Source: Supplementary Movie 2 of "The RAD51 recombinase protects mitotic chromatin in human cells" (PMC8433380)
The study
The authors ask whether RAD51, a DNA repair and replication-fork protein, also acts during mitosis in cells that enter it with incompletely replicated DNA, and whether phosphorylation of RAD51 at serine 14 matters for this. They use human cell lines, inhibitors and gene-edited mutants.

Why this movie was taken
It is one of three live recordings comparing parental HEK293 cells, a RAD51 S14A/- mutant and the mutant complemented with wild-type RAD51. This one shows the mutant, CRISPR-edited so that serine 14 of RAD51 cannot be phosphorylated. The cells express mCherry-tagged histone H2B (red, chromatin) and GFP-tagged lamin B1 (green, nuclear envelope). They were synchronised by double thymidine block and release, held at G2/M for 5 h with the CDK1 inhibitor RO3306, then released to enter mitosis; no aphidicolin was used. Single panel, confocal microscope, one frame every 4.5 min; the printed clock runs from 0 to 153 min. Scale bar 5 µm.

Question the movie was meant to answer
How does a RAD51 S14A mutant cell progress through mitosis, and how long does it take?

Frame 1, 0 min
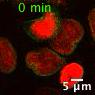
These are HEK293 cells just released from a G2/M block. Removing RO3306 frees CDK1-cyclin B, which normally drives chromosome condensation and phosphorylates the lamins so that the nuclear envelope comes apart. The spindle then aligns the chromosomes, and once every kinetochore is attached the checkpoint allows anaphase, after which lamina re-forms around each daughter nucleus. H2B-mCherry reports chromatin compaction and position, and lamin B1-GFP reports the lamina. RAD51 serine 14 is, from other work, a PLK1 site that promotes RAD51 recruitment to damaged DNA (PMC3280358). The mutant therefore tests whether losing this modification disturbs or delays mitosis, perhaps because under-replicated DNA is left unresolved.

No cell in the field is clearly in mitosis yet. Three central and left-hand nuclei are in interphase or G2, with dim, spread-out H2B inside a thin, lobed lamin rim. The upper cell holds a dense, lobed chromatin mass about 10 µm across, but lamin B1 surrounds it, in places standing about 1 µm off the chromatin and brighter than in any neighbour. Its lamina is therefore still present, which argues against prometaphase. The cell beside the scale bar also has dense, cup-shaped chromatin, with a thin, sharp lamin rim along its visible edge, so it is probably not mitotic either. Strong H2B expression, a rounded nucleus or a dying, pyknotic one could explain this density; the saturated H2B signal hides any finer structure.

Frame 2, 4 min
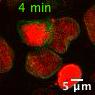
The upper nucleus is changing shape inside an intact lamina rather than assembling a spindle. In about 4.5 min its dense chromatin has drawn in the projecting lobe and become a blockier mass, roughly 10 by 9 µm, without separate chromosomes or a plate. Lamin B1 still surrounds it and is brightest and thickest on the side facing the right-hand neighbour, where the lobe had been. A disassembled lamina would instead spread thinly through the cell. Turning or flattening of a rounded nucleus, or a shift in focus, probably accounts for the new outline.

A small H2B-positive spot lies between this cell and its neighbour. It could be a micronucleus, a nuclear bleb or debris.

The cell by the scale bar keeps a smooth, rounded, dense nucleus with a thin lamin rim, so an interphase or pyknotic nucleus is more likely than mitosis. The neighbouring nuclei keep their lamin rims and dim H2B, with one more deeply indented, so they have not visibly entered mitosis.

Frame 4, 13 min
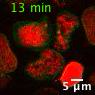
The two central nuclei are now entering mitosis, as expected when CDK1 is freed by RO3306 washout. By 9 min their H2B had turned from even to clumpy while lamin B1 still outlined them. By 13 min the chromatin is coarse, brighter clumps with dark gaps. The right-hand nucleus has lost its continuous lamin rim between 9 and 13 min, giving a starting point for timing this mutant cell. The lower nucleus is about one step behind: its rim has thinned and broken up but can still be followed along nearly half of its edge. That nucleus became indented at 9 min, with lamin gathered in the notch, before its rim faded; dynein pulling the envelope toward a centrosome probably causes this, as known in other cells.

The upper nucleus remains a dense, grainy block with lamin B1 wrapped around it, unlike the two central nuclei that are losing theirs. The cell by the scale bar changes outline but stays smooth, uniformly dense and rimmed. The outer nuclei keep their rims and remain in interphase or G2.

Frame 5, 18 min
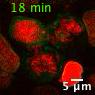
The two central cells have moved from envelope breakdown into prometaphase, and their chromosomes are being gathered inward. The lower cell has lost its remaining lamin rim since 13 min, and its chromatin has contracted from about 15 to 10 µm across, with short streaks arranged around a darker centre. This resembles the prometaphase ring known from other cells, in which chromosomes surround the forming spindle; microtubule capture of kinetochores probably drives it. A faint H2B patch outside the group may be a chromosome not yet gathered in. The right-hand cell has pulled much of its chromatin into a compact clump, leaving a dimmer part behind. Lamin B1 is now diffuse or patchy around both, so early mitosis shows no obvious stall here.

The upper nucleus still has lamin B1 closely around it, which contrasts with the dispersed lamin of the two prometaphase cells and fits a nucleus outside mitosis. Its companion spot persists and may be a micronucleus or envelope remnant rather than a bare chromosome. The smooth, dense cell and the rimmed nuclei show no stage change.

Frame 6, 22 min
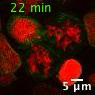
Both central cells are still in prometaphase, about 9 to 13 min after losing the lamina in the right-hand cell and 4 to 9 min in the lower one, and neither has formed a plate. In the lower cell the chromosomes now form an arch roughly 9 by 13 µm around a chromatin-free centre, which strengthens the ring reading. The spindle probably occupies that space, with chromosomes held around its outside. The faint H2B patch that lay apart now seems to join the arch's upper end.

The right-hand cell's chromatin appears as several separate clumps spread over about 13 to 15 µm, so the compact gathering at 18 min was not a steady advance. Kinetochores may be changing attachments as the spindle turns, or the focal plane may be cutting a different part of the chromosome set. This is too early to call a mutant defect.

The upper nucleus has shifted and tapered within its lamin rim, and its spot stays beside it. The smooth, dense cell has only rounded, and the rimmed nuclei remain intact.

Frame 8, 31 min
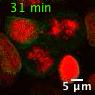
The two central cells are still in prometaphase, about 18 to 22 min after lamina loss in the right-hand cell and 13 to 18 min in the lower one, but both are drawing their chromosomes together. In the lower cell the arch has closed up into a bent, thick band, roughly 12 µm long and 6 to 7 µm wide. A small H2B patch lay outside it at 27 min and is no longer separate at 31 min. This fits congression toward a metaphase plate, probably as kinetochores attach to both poles, although the band is still too irregular to call a plate.

The right-hand cell's scattered clumps have gathered into two brighter masses joined around a dim gap. With no earlier plate and chromatin still linking them, this is more likely a tilted prometaphase ring than anaphase.

The upper nucleus has rounded inside its lamin B1 rim, as expected if it is not dividing. The smooth, dense cell and the rimmed nuclei show no stage change.

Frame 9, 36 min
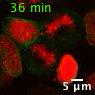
Both central cells have now gathered their chromosomes into metaphase-like plates, about 23 to 27 min after lamina loss in the right-hand cell and 18 to 23 min in the lower one. The lower cell's thick, bent band has straightened and narrowed to about 4 to 5 µm. The right-hand cell changed faster: its two clumped masses became one slightly bent bar about 12 µm long within a single interval, which supports the tilted-ring reading over anaphase. Kinetochores attached to opposite poles probably drive this alignment, although spindle rotation into an edge-on view could make it look abrupt. The two bars are not separating sister sets, because each comes from a different nucleus.

Dimmer chromatin still lies at one end of each plate, so alignment may be incomplete and the checkpoint may still be holding anaphase back. Thus serine 14 of RAD51 is not required to form a plate here; any delay could still come later.

The upper nucleus keeps its lamin rim, and the smooth, dense cell and rimmed nuclei show no stage change.

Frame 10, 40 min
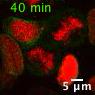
Both central cells are still before anaphase, about 27 to 31 min after lamina loss in the right-hand cell and 22 to 27 min in the lower one, and their plates look looser than at 36 min. The lower cell's bar has bent back into a shallow arch with ragged edges. The right-hand cell's bar has shifted about 4 µm and now has a dim, forked gap near its middle, yet its chromatin remains one connected band with no pair of parallel sets moving apart. Both bars have broadened by less than 1 µm, so alignment has not been lost. Spindle tilt or a changed focal plane could make a plate look looser, although some kinetochores may still be correcting their attachments and keeping the checkpoint active. One cell pair over one interval cannot show that the S14A change delays alignment.

The upper nucleus is a smoother oval with lamin along much of its edge. The smooth, dense cell and the rimmed nuclei show no stage change.

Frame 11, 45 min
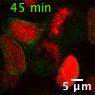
Both central cells still show no clear anaphase, about 32 to 36 min after lamina loss in the right-hand cell and 27 to 32 min in the lower one. The right-hand cell's chromosomes remain one connected bar about 12 µm long, but it has become straighter and narrower, turned by roughly 25 degrees and moved 4 to 5 µm toward one side of the cell. Spindle rotation, probably through dynein pulling on astral microtubules, could do this while the plate tightens. A single daughter set with its sister out of focus is also possible, but no second set is visible.

The lower cell's chromatin has shifted and become a dim, ragged arch around a dark space. It is more likely tilting or leaving the focal plane than decondensing, since no lamina has re-formed around it.

The upper nucleus now carries a thinner, sharper lamin rim along one side as it flattens. The smooth, dense cell and the rimmed nuclei show no stage change.

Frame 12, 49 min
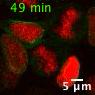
Both central cells remain before anaphase, about 36 to 40 min after lamina loss in the right-hand cell and 31 to 36 min in the lower one, with their chromosomes held as single bars. The lower cell's dim arch is again a brighter bar, about 12 µm long and 5 µm wide. Recovery within one interval supports my view that its plate had tilted or left the focal plane, rather than decondensing. Dim H2B beside the bar's upper end may be chromosomes not yet aligned.

The right-hand cell's bar has moved back by roughly 3 to 4 µm, with diffuse lamin B1 on both sides, and has become broader and dimmer. This return argues against a lone anaphase daughter set and fits a spindle rocking within the cell, probably through cortical dynein pulling on astral microtubules. A faint projection near its lower end could be a misaligned chromosome, which would keep the checkpoint active, but blur prevents certainty.

The rimmed nuclei and the smooth, dense cell show no stage change.

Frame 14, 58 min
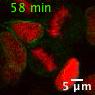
Both central cells have not entered anaphase, about 45 to 49 min after lamina loss in the right-hand cell and 40 to 45 min in the lower one, but the lower one now holds its most convincing metaphase plate so far. Its bar shifted about 5 µm and dimmed at 54 min, then returned by 58 min straight, roughly 12 µm long and 4 µm wide, with chromatin-free cytoplasm on both sides. The dim H2B beside its upper end is no longer separate, so its last chromosomes have probably congressed.

The right-hand cell's bar swung by about 40 degrees and back, then settled about 4 µm to one side, narrower than before. Continued spindle rocking explains this better than anaphase, since no sister set appears, though one could lie out of focus. Faint H2B at its lower end may be an unaligned chromosome.

The parental cell recorded for comparison separates its sisters about 36 to 45 min after its envelope breaks, so the right-hand cell has now outlasted it. A prolonged checkpoint is possible, but so few cells cannot tie it to S14A. The other nuclei show no stage change.

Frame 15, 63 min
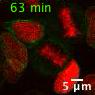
Both central cells are still holding their chromosomes in single plates, about 50 to 54 min after lamina loss in the right-hand cell and 45 to 50 min in the lower one, so sister separation has not visibly begun. The right-hand cell's plate has swung through roughly 40 degrees and its middle has moved about 4 µm back across the cell, while staying one connected bar about 12 µm long. Another reversal like this fits a spindle rocking as a unit, probably through cortical dynein, and further weakens the idea of a lone anaphase set. Small projections at its brighter lower end may be chromosomes not fully aligned.

The lower cell's plate has also shifted about 3 to 4 µm and turned slightly, becoming dimmer, broader and ragged, with faint H2B along one side. Tilt or focus could explain this, but some chromosomes may have left the plate, so my 58 min inference that the last ones had congressed is uncertain. A checkpoint still restraining anaphase is plausible, though its cause is not visible. The other nuclei show no stage change.

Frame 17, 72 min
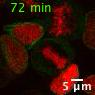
Both central cells remain before anaphase, about 59 to 63 min after lamina loss in the right-hand cell and 54 to 59 min in the lower one, and their plates have turned through very different views. At 67 min the right-hand cell's bar opened into an incomplete ring, about 10 by 13 µm, around a dim centre, while the lower cell's became a broad, faint arch. By 72 min both were bars again. Spindle tilting, showing the plate nearly face-on and then edge-on, explains this reversal better than separation and regrouping of chromosomes.

The right-hand cell's bar now has a narrow bright core flanked by dim, ragged H2B. No paired sets are moving apart; the flanking chromatin may be a still-tilted plate or chromosomes that have slipped out of alignment.

The lower cell's plate is compact, about 11 to 12 µm by 4 µm. Tiny, faint H2B spots appear on both sides. If they are unaligned chromosomes, they could keep the checkpoint active; fragments or noise remain possible.

The upper nucleus keeps a clear lamin rim, as in interphase or G2. The dense cell has become notched without a stage change.

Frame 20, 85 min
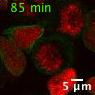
Both central cells still show no visible anaphase, about 72 to 76 min after lamina loss in the right-hand cell and 67 to 72 min in the lower one, and their spindles have probably tipped so that the plates now face the viewer. The lower cell's bar became a dim, grainy disc by 76 min and has stayed one since. Its width of about 11 to 12 µm matches the bar's former length, as expected for one plate turned face-on. The right-hand cell was still a bar at 76 min, dimmed to a partial arc at 81 min, and is now a ring about 10 by 13 µm around a darker centre, where the spindle probably passes through.

No lamin rim encloses either chromatin mass, which argues against mitotic exit and nuclear re-formation. Chromosomes scattering from the plate after a long arrest remain possible, and sisters separating along the viewing axis could be missed. The tiny spots beside the lower plate can no longer be distinguished.

The rimmed nuclei and dense, notched cell show no stage change.

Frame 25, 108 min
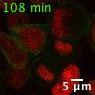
The lower central cell has entered anaphase, about 81 to 90 min after losing its lamina. Its disc turned edge-on into a bar by 94 min, remained one mass at 99 min, and had become two parallel chromatin sets about 13 µm apart by 103 min. Their separation across the former plate, from the same cell, identifies them as sisters. The checkpoint was therefore probably satisfied, letting APC/C trigger separase to cut cohesin while the spindle pulled and elongated.

By 108 min the sets are brighter and shorter, about 7 µm against the plate's 12 µm, but no farther apart, which fits late anaphase compaction. No lamin rim encloses them yet, and no thick chromatin bridge is visible, although fine bridges would be missed. Thus this S14A cell can segregate its chromosomes, after roughly twice the pre-anaphase time of the one timed parental cell (36 to 45 min).

The right-hand cell still shows one chromatin body, turning from a ring into a bar about 12 to 13 µm long, so its spindle probably keeps rocking before anaphase. A dense rod of H2B at the upper edge of the field at 90 to 94 min may belong to a third mitotic cell, but too little is visible to stage it. The dense chromatin by the scale bar now looks like two lobes, possibly fragmenting or overlapping nuclei.

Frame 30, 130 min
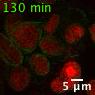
Both daughters of the lower cell have left mitosis: lamin B1 begins to outline one of them at 117 min and rims both by 121 min, about 18 to 22 min after sister separation. Falling CDK1 activity and phosphatases probably let the lamins reassemble on the chromatin. The smooth rods seen at 117 min, about 10 µm long, then swell into rounder, dimmer nuclei about 7 by 9 µm, consistent with H2B-marked chromatin decondensing as nuclear import resumes. The nuclei also move from about 13 to 9 µm apart, probably as the spindle disassembles and the cells respread.

The right-hand cell has now probably entered anaphase, about 104 to 112 min after losing its lamina. Its chromatin was a broad disc at 117 min; by 121 min it is a compact mass with a dim second body opposite, clearly distinct by 126 min and about 10 µm away. An earlier start along the viewing axis cannot be excluded. Neither set has a clear lamin rim.

Thus both S14A cells eventually separate chromatin, with no thick bridge visible, and both took longer than the timed parental cell; two cells cannot show how general this is.

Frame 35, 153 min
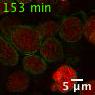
The right-hand cell is leaving mitosis, so both S14A cells followed here have now passed from lamina loss to nuclear re-formation. Its brighter daughter swells from a dense, lobed mass into an even, oval nucleus about 8 to 10 µm across. Lamin B1 marks its edge by 139 min, about 18 min after two chromatin bodies first appeared and much as fast as in the first pair. Lamin dephosphorylation and renewed nuclear import probably drive this; H2B also dims across the field, so its dimming alone does not prove decondensation. The sister nucleus stays small and faint without a clear rim, perhaps because it lies out of focus.

The first pair of daughters remain rounded and rimmed, about 9 to 10 µm apart. A dim H2B patch a few micrometres wide sits beside one of them at 144 to 148 min and is gone at 153 min; an out-of-focus neighbour, a nuclear lobe or a micronucleus could explain it. No obvious bridge is visible. Lamina loss to rim return took roughly 100 to 108 min in the first cell and 122 to 130 min in the second, mostly before anaphase. Whether S14A caused this needs more cells of each genotype.

The dense body's bright core shifts to its edge, leaving grainy lobes; fragmentation or overlapping nuclei remain possible.

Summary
CDK1, released from RO3306 inhibition, normally drives chromosome condensation and lamina disassembly. The checkpoint then delays anaphase until kinetochores are attached, and lamina re-forms as CDK1 activity falls. Two neighbouring RAD51 S14A cells followed this course. Their H2B-marked chromatin became clumped by 9 min, and lamin B1 rims were lost between 9 and 13 min in the right-hand cell and between 13 and 18 min in the lower one. Chromosomes passed through ring-like and scattered prometaphase arrangements and formed metaphase-like plates from about 36 min, though alignment was uneven. The plates then shifted, turned and tipped for more than an hour, probably because the spindles rotated, while checkpoint signalling plausibly restrained anaphase. The lower cell separated its sister chromatin between 99 and 103 min and had lamin rims by 121 min. The right-hand cell showed two bodies by 121 min, and its brighter daughter had a rim by 139 min. By 153 min the visible daughter nuclei were rounded and less compact, with no obvious bridges. The dense upper nucleus kept lamin around it from the start and did not divide; the dense cell by the scale bar began rimmed and later became lobed.

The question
These S14A cells complete the visible sequence of mitosis but spend a long time before anaphase: about 81 to 90 min after lamina loss in the lower cell and 104 to 112 min in the right-hand cell. Lamina loss to rim return takes roughly 100 to 108 and 122 to 130 min. Frames at 9 to 18 min show entry, 36 to 99 min the prolonged plate stage, 99 to 103 and 117 to 121 min separation, and 121 and 139 min rim return. In the companion recordings, the parental cell takes about 36 to 45 min from envelope breakdown to anaphase and the main complemented cell about 32 to 45 min, so both mutant cells are slower, mainly before anaphase. A second, dimmer cell in the complemented recording, already condensed at 0 min, still had not clearly separated its chromatin by 81 min. Slow mitosis is therefore not exclusive to the mutant, and so few cells cannot show that S14A causes the delay. Blur and focal changes could hide bridges, small fragments or an earlier second anaphase.

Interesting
Both plates repeatedly turn and shift, for example between 36 and 85 min, while the nucleus next to them hardly moves. Weak cortical anchoring or uneven dynein pulling could cause this. I am fairly sure of the movement but unsure of its cause or any link to S14A; the dim complemented cell also turns between bar and ring views. Three-dimensional imaging of tubulin and centrosomes in all three genotypes would test it.

The long stage is before anaphase, whereas lamina returns about 18 to 20 min after separation in both cells. Unaligned chromosomes or acentric fragments, perhaps the tiny H2B spots beside the lower plate at 72 min, could prolong checkpoint signalling. Confidence in the spots is low because blur limits detection. Live imaging of centromeres and MAD2, plus brief MPS1 inhibition, would test whether checkpoint signalling holds these cells.

The upper nucleus has dense chromatin inside a bright lamin shell and flattens from about 10 by 9 to 12 by 7.5 µm by 49 min without dividing. It may be a strongly H2B-expressing interphase or G2 nucleus, or a recent daughter respreading. Confidence is low on which, since H2B dims across the field. Earlier, volumetric imaging with a cyclin B reporter and later DNA-content measurement would distinguish these.

